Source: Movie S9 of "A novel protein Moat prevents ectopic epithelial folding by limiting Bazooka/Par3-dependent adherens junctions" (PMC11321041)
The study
The authors characterise a previously unstudied Drosophila gene, CG14427 (named moat), in early embryos around the start of gastrulation. They compare wild type with a CRISPR deletion mutant, looking at cell junctions, contractile myosin and the folding of epithelial sheets.

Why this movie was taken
To look at the polarity protein Bazooka (Baz, fly Par-3), which collects at cell-cell junctions, in the ectoderm, as a companion to movies of the mesoderm. Left panel: wild type; right panel: moat-/-. The image is greyscale; the signal is most likely Baz::GFP, as in the paper's other live Baz imaging, but the file's caption does not say so. The views look down on the epithelial sheet by confocal microscopy. The printed clock, read as min:s, runs from 00:00 to 23:00 over 93 frames, so about 15 s per frame if evenly spaced. No scale bar is visible in the frames seen.

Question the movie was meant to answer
How does Baz at the junctions of ectoderm cells behave over time, and does it differ between wild type and moat mutants?

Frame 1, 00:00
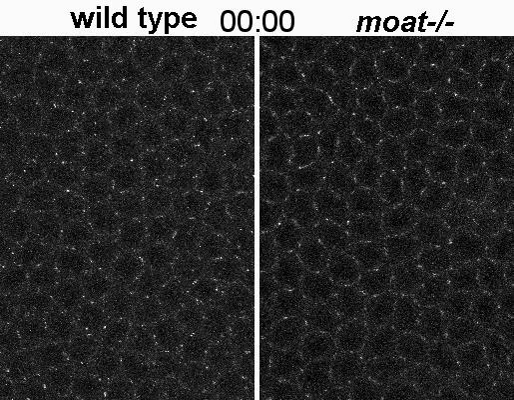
The ectoderm here is a single sheet of columnar cells, formed as membranes partition the syncytial embryo. Bazooka, the signal presumably tagged with GFP, is a membrane-bound scaffold that oligomerises near the top of the lateral membranes. In other work on this embryo, it positions E-cadherin–catenin clusters as spot adherens junctions, which later gather into a more continuous apical belt; during germband extension Baz also becomes enriched on dorsal–ventral cell contacts. The junctions must hold neighbours together yet remodel as myosin pulls on them. The comparison asks whether losing moat changes how Baz assembles and persists in ectoderm, away from the strongly constricting mesoderm.

At the start, both sheets are at an early stage of junction assembly: Baz sits in small, separate clusters around roughly polygonal cells, with no complete belt. Wild-type cells carry mostly isolated puncta on barely visible outlines. Mutant cells already show Baz tracing more of their borders, with a few short linear stretches, so moat is clearly not needed for Baz to reach the cell edges. The fuller outlines could reflect altered clustering, but a slightly different embryo age or focal depth could produce the same difference. Neither sheet shows an obvious preference for one edge orientation yet.

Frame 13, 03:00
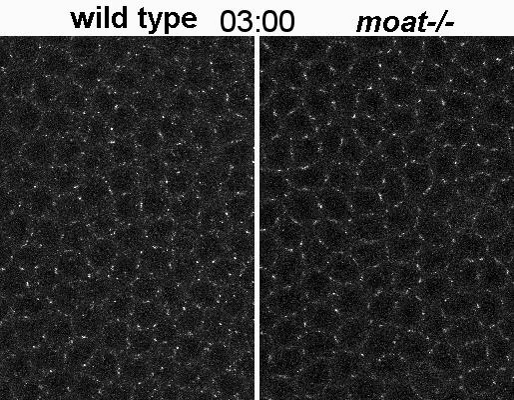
Both sheets are still in the spot-junction phase, slowly concentrating Bazooka at cell borders. Over three minutes, wild-type cells gain more numerous and brighter puncta, by roughly a quarter in number, with no sudden step. The clusters remain separate along faint outlines, and some line up in short beaded rows. This would fit Baz oligomers growing as they capture more protein from the cytoplasm or merge with neighbours, though clusters moving into the optical plane could look similar. Most bright puncta keep their site from one time point to the next, but merging and capture cannot be told apart at this spacing.

Mutant borders also acquire brighter spots while keeping their fuller, partly linear outlines, so Baz accumulates at edges without moat. The difference between genotypes persists, so it was not a single-frame fluctuation, but embryo age or focal depth could still explain it. Cells in both sheets stay roughly polygonal, with no obvious directional stretching or edge bias, suggesting that tissue-scale remodelling has not visibly begun here.

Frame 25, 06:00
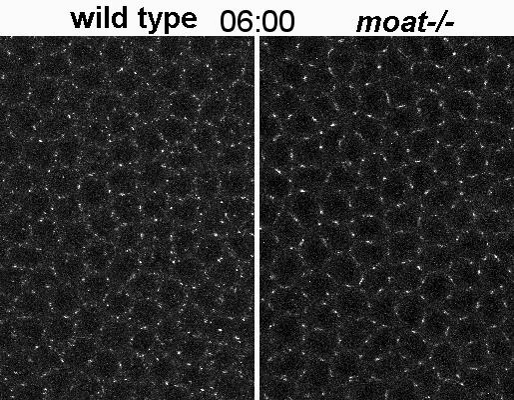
Both sheets are still assembling spot junctions, but Bazooka is already being laid out differently. Wild-type cells add small Baz clusters that line up in beaded rows, and their borders fill in until they are at least as well covered as the mutant's, a lead the mutant held until about 05:00. In moat mutants, Baz is increasingly concentrated in brighter dots and short bars along the edges, while the stretches between them barely change, so the mutant's early outlines are not maturing into a continuous belt.

Coalescence of neighbouring oligomers, or exchange that favours larger clusters at the expense of smaller ones, would probably produce the mutant pattern. A small shift of the junctions relative to the focal plane could contribute. So far the brightest mutant clusters also hold their sites better: about 70% are still in place after two minutes, against about 45% in wild type. Clustering therefore proceeds without moat, and the mutant ectoderm shows no sign of losing junctional Baz. Cells in both sheets remain roughly polygonal, with no clear neighbour exchange or consistent edge bias, so Baz is reorganising before any obvious tissue-scale deformation in this region.

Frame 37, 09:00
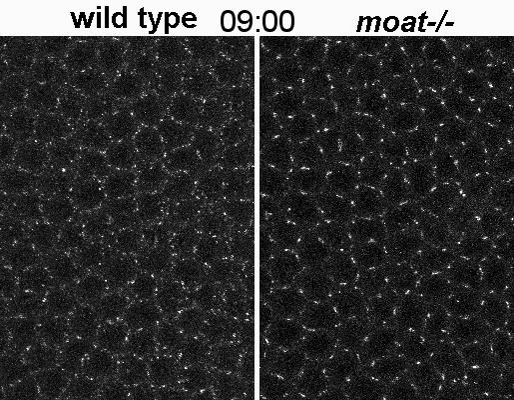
The two sheets are now organising Bazooka differently: mutant cells gather it into compact, bright clusters, whereas wild-type cells keep it spread over many fine ones. The mutant change is gradual over the three minutes. Dots and short bars grow and sharpen along the edges, while the stretches between them stay dim rather than emptying. Wild-type puncta are still small, but they keep increasing in number, and their beaded rows outline more of each cell.

Mutant clusters probably grow by recruiting Baz from the cytoplasm. The mutant cell interiors darken over these minutes while the sheet's average signal holds steady, as expected if Baz moves from a diffuse pool into clusters; bleaching of the diffuse signal could contribute. Moat could normally limit this coarsening or help distribute Baz, but an older mutant embryo would also look more consolidated. Cells are only beginning to widen slightly, and neither sheet shows neighbour exchange or a convincing edge bias, so this divergence precedes obvious tissue deformation here.

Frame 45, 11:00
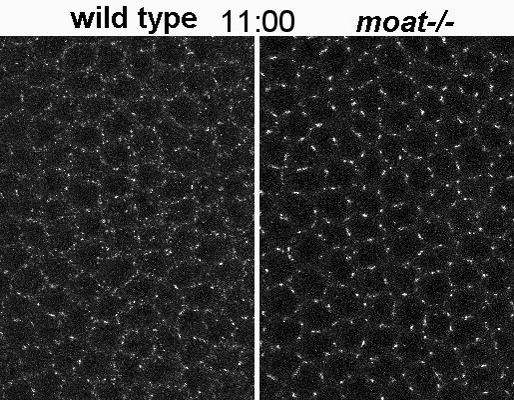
Both sheets are still accumulating Bazooka at their junctions over these two minutes, in opposite styles. Mutant cells keep enlarging compact dots and short bars, whose average footprint grows by about a sixth, and dim membrane remains between them. Wild-type ectoderm cells instead add puncta and fill in their beaded borders a little further.

The brightest clusters are recognisable from one time point to the next in both genotypes, about 80% keeping their site over 15 seconds, and roughly half do so over two minutes. Coarse mutant assemblies therefore do not visibly outlast the brighter wild-type puncta, as firmer anchoring of larger oligomers would predict. This argues that moat loss changes how much Baz a site gathers more than how long the site lasts, though exchange of molecules within a cluster cannot be seen. Without moat, junctional Baz is thus retained in coarse assemblies, and a more advanced embryo could still contribute. Cells in both sheets remain polygonal, slightly wider than tall, without clear neighbour exchange or edge bias.

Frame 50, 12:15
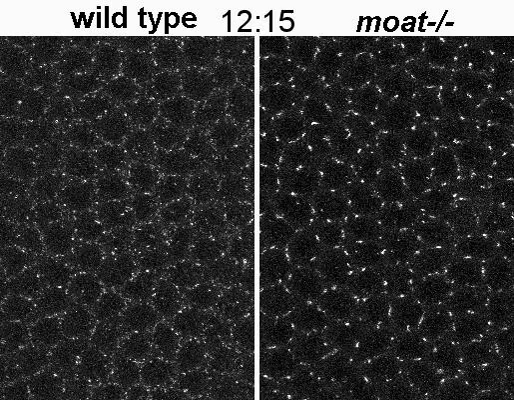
Mutant cells continue to build coarse Bazooka clusters over these 75 seconds, more slowly than before, while wild-type cells keep many fine puncta along beaded outlines with little change. Mutant clusters get slightly larger and brighter, and not every edge reduces to one or two: several borders carry curved rows of three or more beads. Bars also change brightness and outline within 15 seconds on borders that remain recognisable. The mutant assemblies are therefore probably not frozen; clusters may shift, split or exchange Baz within a stable edge, though small focal changes could mimic this, and the frames cannot give turnover rates.

The tissue has also begun to deform. Both sheets now drift, and mutant apices are roughly a tenth larger than at the start, mainly by widening along one axis. In wild-type ectoderm elsewhere, the invaginating mesoderm pulls lateral cells toward the ventral midline and stretches them (PMC11081494), so a similar pull is a reasonable guess, although no body axis is marked. Loss of moat still favours coarse clustering, with embryo age unresolved. I see no clear neighbour exchange or edge bias.

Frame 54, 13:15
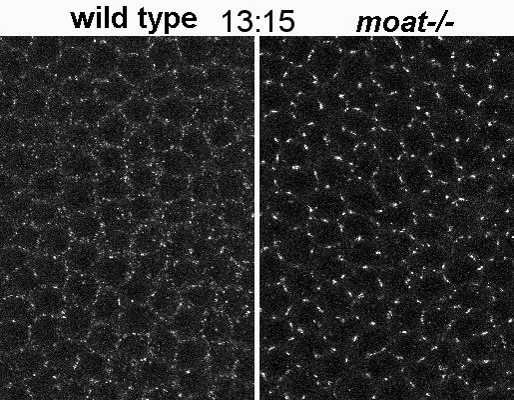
Mutant cells hold coarse Bazooka clusters at particular border sites while reshaping them, and the clusters still gain slightly over this minute. Several mutant clusters keep nearly the same position relative to neighbouring clusters throughout, yet compact dots lengthen into short bars or beaded lines and brightness varies between moments. A cluster's site therefore appears to outlast its exact shape. This could mean that Baz subunits exchange or slide along the membrane around a cadherin–catenin anchor, although slight tilting or focal movement could also change a bar's outline.

Wild-type cells still spread Baz through many fine puncta along beaded outlines, which fill in a little further despite their flicker. Bright wild-type puncta keep their sites about as often as mutant clusters, so site persistence is not itself the mutant difference. Moat loss thus remains associated with coarse Baz assemblies rather than failed junctional recruitment, with embryo age unresolved. The mutant sheet is now moving as a whole and its cells remain widened, so its clusters are being carried as the tissue deforms. I see no clear neighbour exchange or consistent edge bias in either sheet.

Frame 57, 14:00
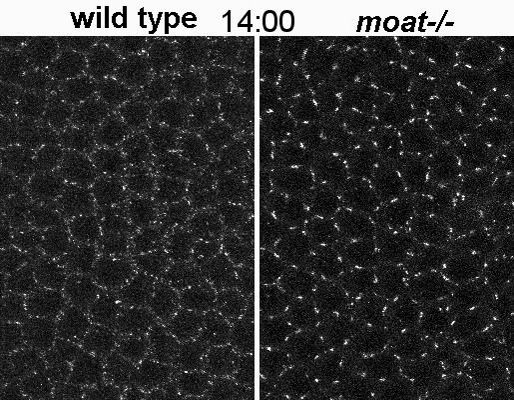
Bazooka's contrasting arrangements persist: mutant cells hold coarse clusters at recurring border sites, and wild-type cells spread Baz over fine puncta. Wild-type borders are still filling in, with more of each outline traceable than a few minutes ago and individual beads slightly larger, so the slow gain outlasts the moment-to-moment flicker.

One mutant junction shows local remodelling. Short bars there give way within 15 seconds to a ring-like knot of several spots, narrower than a cell, which then loosens but remains as a group of separate clusters. Baz probably rearranged around a meeting point of several borders, or a small patch of membrane bent through the focal plane; the outlines are too incomplete to show a neighbour exchange. This supports the view that mutant assemblies stay in place while their parts move or exchange.

Mutant cells are nearly a fifth larger apically than at the start, having widened mostly along one axis, while wild-type cells have hardly grown. The two tissues are therefore no longer under the same deformation, which could itself spread a mutant cell's Baz over a longer border. Neither sheet shows a consistent edge bias.

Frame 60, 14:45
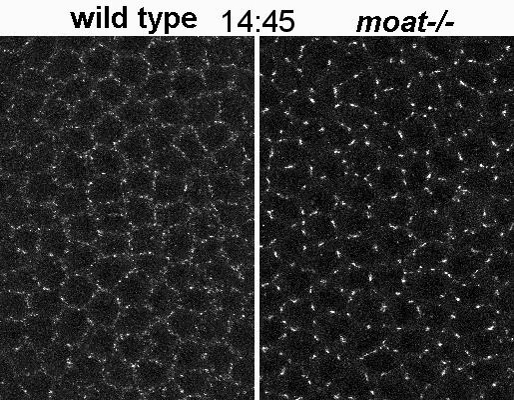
Mutant junctions reshape their Bazooka clusters in place over these 45 seconds, while the coarse arrangement is retained. The multi-spot knot draws into short, branched bars within 15 seconds, then loosens again at nearly the same junction. Nearby, a compact cluster lengthens into a bar along its border between the last two time points, while another bar keeps its place throughout. Reversible changes like these fit an anchored site whose Baz subunits spread and regroup along the membrane. They ride on a slow net coarsening across the mutant sheet that is too small to see from one moment to the next. Slight focal movement could produce some of the reshaping.

Wild-type cells still distribute Baz through fine puncta, but these now begin to become fewer and larger while the outlines grow more continuous. Neighbouring beads are probably merging, or growing until they touch, so wild-type junctions are maturing even though any one outline flickers.

The mutant sheet is moving steadily and its cells continue to widen. I see no completed neighbour exchange or consistent edge bias in either sheet.

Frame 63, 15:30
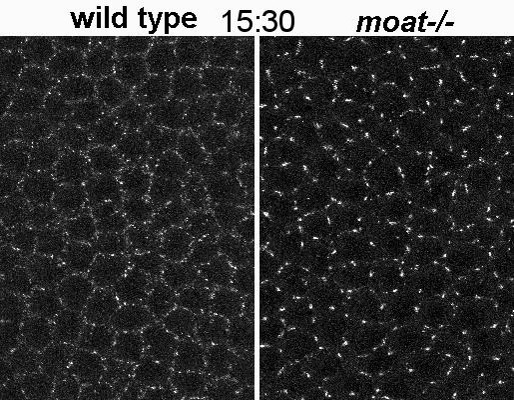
Mutant junctions hold their Bazooka sites while reshaping what occupies them. One mutant bar remains on the same border at all four time points, stretching into a thin beaded line and then compacting again. Another nearby bar breaks into dimmer spots by the end. At the junction that carried the multi-spot knot, an oblique bar and a spot give way in the last 15 seconds to two short, roughly parallel bars. These could mark opposite sides of a narrow cell apex or regrouped Baz on converging borders; the missing outlines leave a neighbour exchange unproven.

Wild-type cells keep Baz in fine puncta, now along outlines that are mostly traceable across the sheet. One border briefly concentrates it into a brighter row, which soon looks patchier, so local gathering is possible without moat being lost. The wild-type sheet covers most of its border length, while the mutant covers about two-thirds and leaves long dim stretches.

Mutant cells keep widening as their sheet moves, so the same Baz is being spread along longer borders; however, the gaps formed before this stretching became strong. Focal movement and embryo age remain alternatives. Neither sheet shows a consistent edge bias.

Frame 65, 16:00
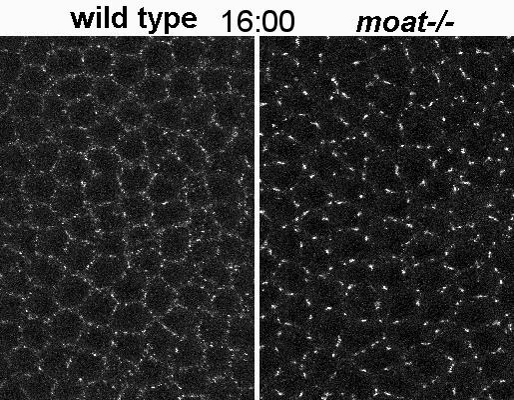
Mutant junctions move Bazooka both ways over these 30 seconds, gathering it in some places and spreading it in others. One beaded bar between mutant cells resolves within 15 seconds into two compact clusters separated by a dim gap, and they remain apart at the end. Close by, a few isolated spots become a straight beaded row along a border. The two parallel bars from the last note shorten into a tight group of compact clusters at about the same place, so they were probably a passing arrangement rather than a sign of neighbour exchange.

Splitting along a border would fit Baz regrouping around separate cadherin–catenin anchors, perhaps helped by the continuing stretch of the mutant cells, although a tilting membrane could hide the middle of a bar. Wild-type cells keep fine puncta on nearly complete beaded outlines, and last note's brighter row has not been retained as a coarse cluster. The genotype difference therefore still lies in how Baz is packed, not whether it reaches junctions; embryo age remains unresolved. Neither sheet shows a consistent edge bias.

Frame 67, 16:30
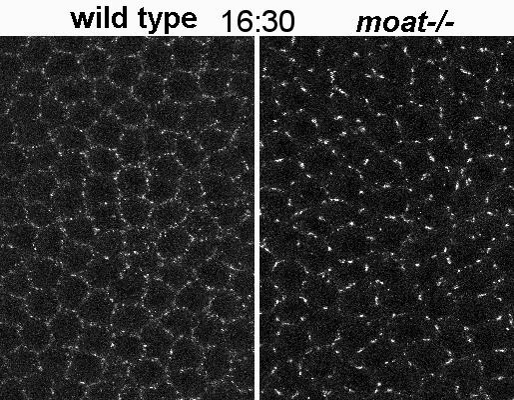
Mutant junctions hold their Bazooka sites while spreading or compacting what sits there. A three-bead row and several bars between mutant cells shift together but keep their spacing, as expected if clusters are carried with the moving sheet, which now travels about one cell diameter in six to seven minutes. Near them, a spot that is compact at 16:00 and 16:15 gives way to a beaded line along its border by 16:30. At the multi-spot junction, the tight group opens within 15 seconds into short bars, and a beaded arc now runs from it partly around a neighbouring cell. Baz there probably occupies several converging borders, though tilting membrane could bring more border into focus. One bar's comb-like edge at the end may be motion during scanning rather than regrouping.

Mutant cells are by now about a quarter larger apically than at the start and wider along one axis, whereas wild-type cells are near their starting size. Wild-type cells still carry fine puncta on nearly complete beaded outlines, and one outline becomes almost complete within 15 seconds, which is within the usual flicker. Neither sheet shows a clear neighbour exchange or edge bias.

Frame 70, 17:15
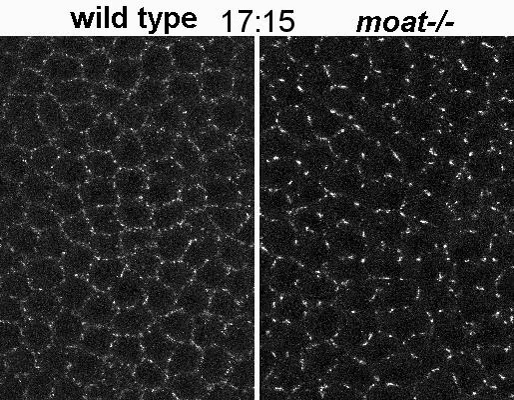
Mutant junctions show both spreading of Bazooka along borders and fragmentation. In one mutant neighbourhood, a loose group of spots gives way within 15 seconds to a beaded line, and by 17:15 Baz traces three short arms meeting at a point, probably a vertex where three cells touch. Baz may have spread from local clusters along the adjoining membranes, although a slight tilt could have brought more border into focus. A compact cluster nearby lengthens into a bar at the same site. The multi-spot junction does the opposite, its short bars breaking into smaller, dimmer spots.

Wild-type cells are beginning to concentrate Baz locally within their finer pattern. Puncta across the sheet become fewer and larger, and by 17:00 a bright short bar forms on the border between two stacked cells and is still there at 17:15. On either side of that pair, beaded borders of successive cells line up into long rows. A single outline can still turn patchy within 15 seconds, but this gathering outlasts the flicker and shows that moat does not prevent larger Baz assemblies.

The mutant sheet keeps moving and its cells keep widening. Neither sheet shows a clear neighbour exchange.

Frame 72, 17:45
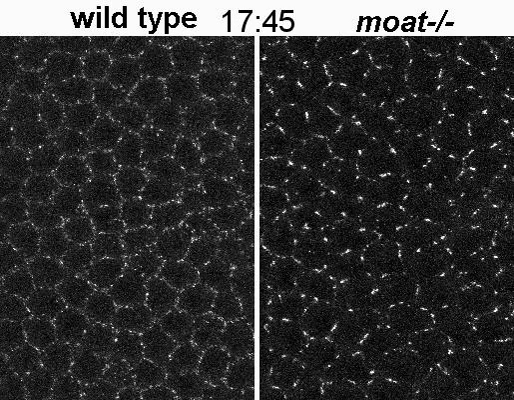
The mutant junctions that had spread or fragmented Bazooka now partly reverse. The three arms at the probable vertex shrink to a short bar and a few separate spots by 17:45. At the multi-spot junction, the small, dim spots regroup within 15 seconds and then form a branched, beaded line. The last note's fragmentation there therefore need not have meant lasting dispersal.

Elsewhere, one compact mutant cluster lengthens into a beaded row between 17:30 and 17:45. Nearby, a straight beaded line fades within 15 seconds, leaving a small group of spots at about the same place. Baz is probably redistributing among nearby membrane sites, although apical membrane moving through the focal plane could produce the same reversals, especially as the mutant sheet is moving and its cells are about a third larger than at the start.

Wild-type cells keep mostly fine puncta on traceable outlines, but the bright bar between two stacked cells stays on its border through both new time points, and the long rows beside it also persist. Wild-type junctions can therefore retain a locally concentrated Baz site. Neither sheet shows a clear neighbour exchange.

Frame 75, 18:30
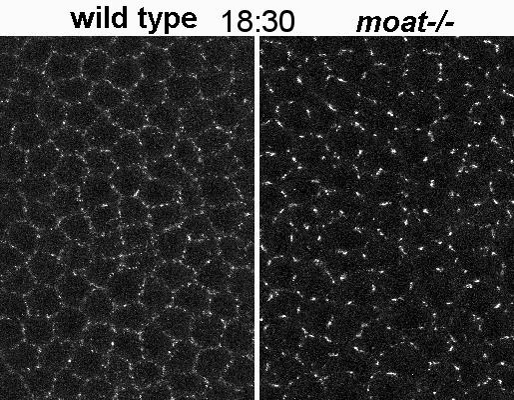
Mutant junctions extend Bazooka along borders and then break it up again while their stronger sites persist. At the multi-spot junction, the branched line lengthens within 15 seconds into a beaded arc reaching a bright cluster on a neighbouring border. That link weakens by 18:15, and the remaining line loosens into separate, dimmer spots by 18:30. Below it, another group of spots becomes a thin curved line at 18:15, then breaks up just as quickly.

A compact cluster and an oblique bar nearby hold their places throughout. Mutant Baz is therefore probably anchored at a few strong sites while weaker Baz between them comes and goes, although apical membrane tilting through focus could briefly reveal such arcs.

Wild-type cells keep fine puncta on mostly traceable outlines. The bright bar between two stacked cells is still on its border after more than a minute, as are the long rows flanking it. Borders parallel to those rows carry slightly more Baz on average than the others, a first hint of edge bias that is not yet convincing. Neither sheet shows a clear neighbour exchange.

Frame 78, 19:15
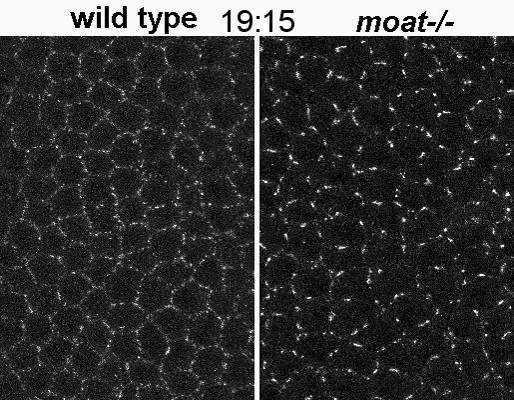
Wild-type junctions are becoming planar polarised. By 19:15, borders of one orientation carry about a fifth more Bazooka than those running across them, and in places the favoured borders of successive cells line up into long beaded rows. The bright bar between two stacked cells holds its border too, though other brief bars do not. During germband extension, Baz is enriched on borders running along the head–tail axis, complementary to myosin (PMC11756375), so this is probably the start of that polarity, but no body axis is marked here to test it.

Several mutant borders spread Baz into longer lines together, mostly between 18:45 and 19:00. A compact bar stretches into a thin line, then shortens again at the same site. Separate clusters nearby join into an angled beaded row, and others form an arc around part of a cell; both are still recognisable 15 seconds later. Such arcs suggest that membrane between strong clusters carries weaker Baz that is sometimes visible. A shared shift of the apical surface through focus seems at least as likely as spreading.

Mutant edges show no comparable bias, even though mutant cells are now clearly enlarged and wider along one axis. Neither sheet shows a clear neighbour exchange.

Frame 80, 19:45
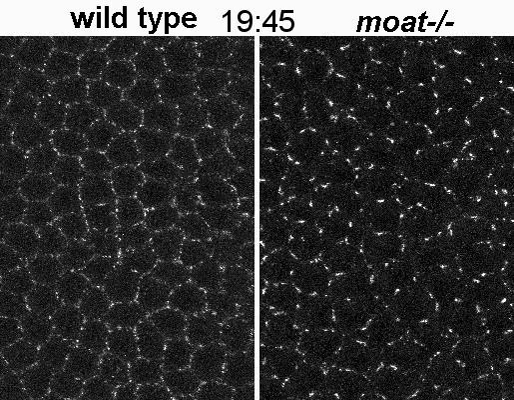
Mutant junctions again keep their strong Bazooka clusters while the weaker Baz between them changes. The arc partly surrounding one mutant cell loses its fainter half by 19:30, but its brighter end persists as a short oblique bar. Nearby, a compact knot draws out along its border within 15 seconds, and by 19:45 it lines up with neighbouring clusters in a longer beaded row. The multi-spot junction thins, then regains a branched group of spots. Opposite changes on nearby borders are harder to explain by one uniform focal shift than the shared lengthening in the last note, so local Baz redistribution probably contributes, although uneven tilting of the apical surface could still produce them.

Wild-type cells retain their new edge bias, with borders of the favoured orientation carrying about a quarter more Baz than the others. Their puncta continue to become fewer and larger, the two long rows remain aligned, and the bright bar between the stacked cells is still in place after nearly three minutes. Wild-type junctions thus concentrate Baz too, but on selected borders and without losing their outlines. Neither sheet shows a clear neighbour exchange.

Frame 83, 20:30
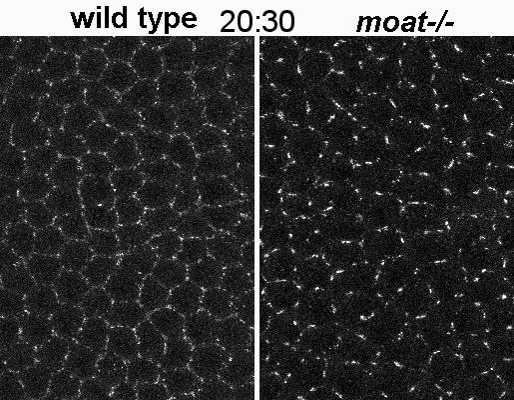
Wild-type cells keep concentrating Bazooka on borders of one orientation, while mutant cells keep it in coarse clusters that are not ordered this way. In wild type, one long border looks thin and almost continuous at 20:30, one of the rows that has stayed aligned for several minutes, while the short border beside it still holds its single bright cluster. Both are therefore lasting features rather than flicker.

In the mutant, two separate groups of clusters begin to extend toward each other by 20:15, and by 20:30 they form a nearly straight beaded line. Baz has probably spread along the intervening membrane, perhaps as the border straightened under tension, although a tilting border coming into focus could look the same. The multi-spot junction draws into an oblique line at 20:00, then resolves into an oblique bar and a compact cluster. Farther away, a long row with a side arm appears at 20:15, probably at a vertex, and a shorter branched bar remains there 15 seconds later.

Mutant edges running along the direction in which the cells have widened carry slightly more Baz than the others, a weak bias. I see no clear neighbour exchange in either sheet.

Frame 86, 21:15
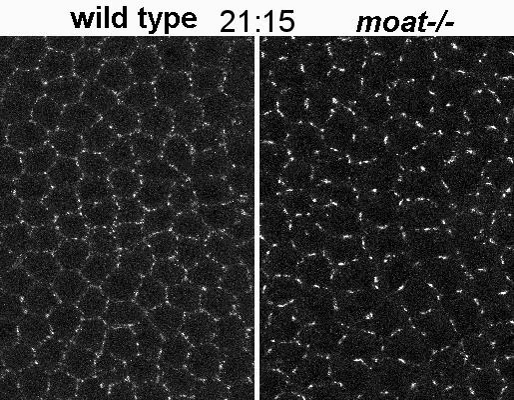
Mutant junctions spread Bazooka along some of their borders without losing their coarse clusters. One compact cluster stretches into a thin oblique bar by 21:00 and keeps that form at 21:15. A neighbouring bar lengthens stepwise into a beaded oblique line, and a few spots on another border become a row that lasts. These gains build over two or three time points, so they exceed the usual flicker. Baz is probably extending from anchored clusters into weaker membrane between them, although a slow drift of the apical surface through focus could reveal the same borders together. The nearly straight line seen at 20:30 does not last: it breaks into several groups by 20:45, then forms a branched arrangement at the same junction, so it was a reversible rearrangement.

In wild type, the edge bias holds, with favoured borders carrying more than a quarter more Baz than the rest. The long aligned border remains beaded and traceable. The bright cluster beside it stays until 21:00 and dims by 21:15, after about four minutes on the same short border. Beads elsewhere are still becoming fewer and larger. Neither sheet shows a clear neighbour exchange.

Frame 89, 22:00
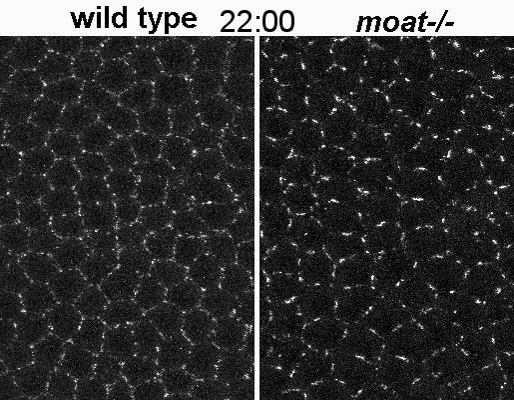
Some mutant junctions pull Bazooka back into compact clusters, so the spreading in the last note was not a lasting trend across the sheet. A beaded row on one mutant border breaks up by 21:30, aligns as a few short pieces, and by 22:00 is dominated by a single bright bar. An oblique line nearby shortens within 15 seconds and stays compact. Baz probably regroups around the strongest cadherin–catenin anchors, although the weaker parts of a border could also tilt out of focus.

One mutant vertex does the opposite: Baz traces three arms by 21:45 and still does at 22:00, so local spreading continues without a general focal shift explaining everything. Several of the brightest mutant bars lie roughly parallel, on edges along the axis in which the cells have widened. This bias is weak, with other orientations common, and could simply reflect longer edges.

Wild-type cells have the clearer polarity. Their favoured borders remain richer in Baz, mostly in another orientation relative to the sheet, and one long row still spans several cells. Both sheets are now nearly still in shape, although both keep drifting. I see no clear neighbour exchange.

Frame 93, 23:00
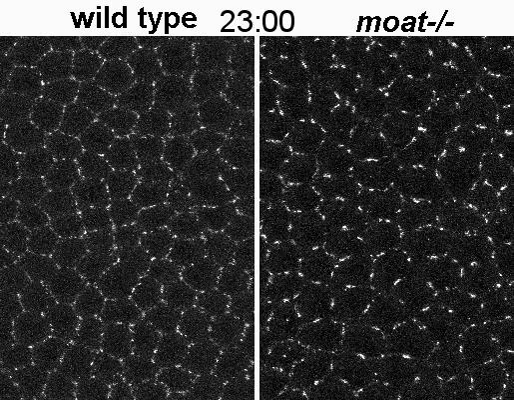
The two sheets end with Bazooka organised differently at both the border and the tissue scale. Wild-type cells carry fewer, larger beads along mostly traceable outlines, with borders of one orientation clearly richer in Baz. That planar bias has lasted more than three minutes, although bars on individual borders come and go.

Mutant cells keep coarse, bright clusters and dim stretches. The multi-spot junction now has two strong sites, an oblique bar and a compact cluster, with weaker beads appearing and disappearing around them. On a nearby border, a beaded line present at 22:30 gives way by 23:00 to one bright cluster near its end, while several cells carry curved beaded outlines that cannot be tested further.

Moat is therefore dispensable for junctional Baz here; its loss accompanies coarser clusters, probably because Baz clustering is less restrained. It also accompanies larger, widened cells and only a weak edge bias, but the mutant could be under a stronger tissue pull, at a different place or age. Focal depth and display scaling remain uncontrolled in this one-to-one comparison. I see no clear neighbour exchange.

